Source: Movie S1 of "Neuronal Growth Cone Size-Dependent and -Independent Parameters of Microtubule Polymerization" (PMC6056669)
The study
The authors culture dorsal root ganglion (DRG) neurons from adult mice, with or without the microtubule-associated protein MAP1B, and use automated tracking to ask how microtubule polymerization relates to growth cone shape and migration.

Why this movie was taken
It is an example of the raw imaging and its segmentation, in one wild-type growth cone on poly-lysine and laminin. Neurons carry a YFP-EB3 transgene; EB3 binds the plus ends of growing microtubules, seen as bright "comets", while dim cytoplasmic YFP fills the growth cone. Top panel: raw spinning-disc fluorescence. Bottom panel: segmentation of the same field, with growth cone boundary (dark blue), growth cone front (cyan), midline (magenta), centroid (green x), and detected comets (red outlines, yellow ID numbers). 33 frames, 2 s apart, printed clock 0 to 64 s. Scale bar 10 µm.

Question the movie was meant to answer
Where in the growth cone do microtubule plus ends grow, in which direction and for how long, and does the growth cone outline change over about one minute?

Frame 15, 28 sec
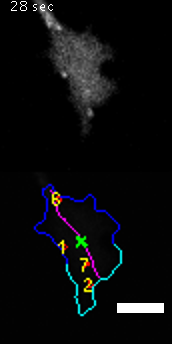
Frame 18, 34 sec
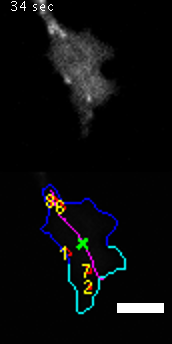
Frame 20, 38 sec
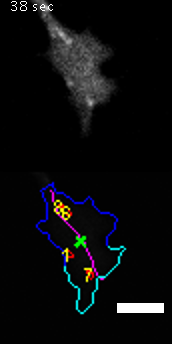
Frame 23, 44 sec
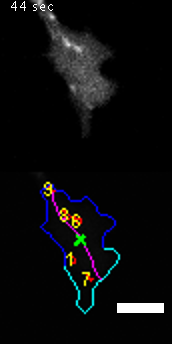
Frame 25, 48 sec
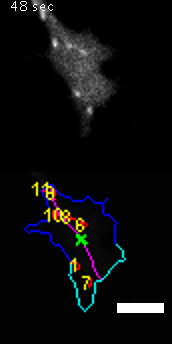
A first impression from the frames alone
Microtubule ends repeatedly stall at the projection base: comets 2 and 7 stop at nearly the same depth and comet 1 slows behind them. The frames show comet 2 stalling repeatedly and being lost just inside the projection by 38 s. Comet 7 hesitates at the mouth, enters at 52 s and then nearly stops at about the same depth, still several µm short of the tip. Comet 1 arrives from the margin and slows behind it. Repetition at one site suggests a local barrier or capture site, not random pausing. The barrier could be dense or contracting actin, a narrow neck or cortical capture. Retrograde flow at rates known from other growth cones seems too slow to cancel this growth. Comets also pause elsewhere and comet 1 partly rebounds, so the cause is inference.

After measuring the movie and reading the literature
Growing microtubule ends slow inside a narrow projection
In one nerve growth cone, two of three tracked microtubule ends enter a thin forward projection and slow almost to a halt at similar depths short of its tip, which resembles the slowing the paper reports near the front edge and is not shown to mark a special stopping site.

The first reader proposed that the base of a projection holds a barrier or capture site for growing microtubule ends. The test this needs, that slow positions coincide more than chance, does not support it. For comets 1, 2 and 7 there is one co-located slow pair against 0.38 by chance (p = 0.38). A planted-stall control shows the test detects a shared site with six tracks but never with two or three, so here it is uninformative. The decisive test, actin imaging with perturbation, cannot be run.

What is seen is narrower. In one growth cone, 2 of 3 tracked comets slow strongly inside the projection. Comet 2 falls from 0.32 to 0.038 µm/s, dims and is gone by 38 s; comet 7 falls from 0.24 to about 0.05-0.06 µm/s but creeps on. The bends are visible in a raw kymograph, and drift and localisation noise are too small to make them. Last positions differ by about 0.6 µm, with 5-6 µm of outline ahead. Comet 1 slows at the body edge, 2.3 µm behind; its rebound is within noise.

The likeliest explanation is ordinary slowing near the boundary. In the projection the side walls lie close, mostly 0.5-1.6 µm from the comets, and count as front in the authors' measure. Median speed falls from 0.49 µm/s beyond 6 µm to 0.11 below 1 µm, and Figure 4 of the source paper plots slowing within 2 µm.

Several measurements do not fit neatly. The slowest stretch is slightly farther from the edge than the one before it. The paper's curve is nearly flat beyond 2 µm, whereas ours keeps rising. Area (about 170 µm²) and body speeds exceed the paper's wild-type ranges when the printed bar is used, so absolute comparison is unsafe. Depth and edge distance are confounded. The projection loses about half its distal signal, so thinning or focus may contribute. Edge slowing is uneven in Movie 3's thin growth cones.

In the other movies there is no excess of shared slow positions in 0 of 10 sets that would indicate fixed sites (none significant), though this tests whole growth cones and could miss a site used by a few comets.

The cause is untested: neither actin nor the microtubule lattice is labelled. Published work already describes actin flow restricting microtubules at the periphery and EB3 meeting drebrin at proximal filopodia. What remains new is one near-match in depth between two comets, no better than chance.

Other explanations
1. Local actin barrier or capture site at the base (about 10%). For: two comets end 0.6 µm apart. Against: co-location p = 0.38, underpowered; two random end points along about 5.7 µm match this closely about 20% of the time (inference); comet 7 passes comet 2's end; comet 1 slows elsewhere; no excess in the other movies. Decisive test, actin imaging with local actin or myosin inhibition, cannot be run here.
2. Projection thinning or leaving focus (about 20% as a contributor). For: distal signal falls from about 7900 (16 s) to 3500-4100 (36-64 s). Against: width beyond y 120 stays about 1.3-1.9 µm except at the faintest tip rows; much of the dimming precedes comet 7's entry.
3. Retrograde flow cancelling growth: proposed by the authors for the 2 µm zone; not measurable here.
4. Plus end pausing or switching to shrinkage: comet 2 dims before loss; compatible with all above.
5. Drift or tracking artefact: rejected.

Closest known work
Nearest: PMC6056669 (source, opened): the same slowing near the front at population level (Figure 4). Left as new: only that two ends in one projection slow at depths 0.6 µm apart, which is not beyond chance.
PMC9016625 (opened): cryo-electron tomography; says transition-zone actin is not simply a physical barrier and cites retrograde flow as the main restriction on microtubule entry to the periphery; static.
PMC3907036 (opened): Xenopus growth cones; microtubules move mainly rearward with actin flow, strongest at the periphery, and follow shared paths; no stall site in passages read.
PMC4485311 (opened): review; arcs corral microtubules, drebrin labels actin bundles in proximal filopodia and meets EB3.
PMC12876149 (opened): EB3 in adult retinal ganglion and DRG neurons; no projection stalls in passages read.
PMC2173029 (Schaefer 2002): tried, not in the open collection.

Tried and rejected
Drift, repeated frames and localisation noise as causes. Comet 1 queueing against comet 7 (2.3 µm apart). Comet 1 rebound (not beyond noise). First automatic track of comet 1 jumped to other comets, redone with waypoints. First generic tracker found nothing because of the outline step, fixed in a check, where clock text gave some false Movie 2 tracks; these were removed in a check. Shared-site test: no excess in any movie. Its first planted control failed because the planted stall was stepped over and gave no slow points. Repeated correctly: a shared stall is detected in 20 of 20 simulations with 6 or more tracks, 0 of 20 with 2 or 3. Random stalls give p near 1, so the test is conservative, and a site used by only a few of many tracks could be missed. Authors' labels 4 and 5 match a faint, nearly stationary patch and were not used.

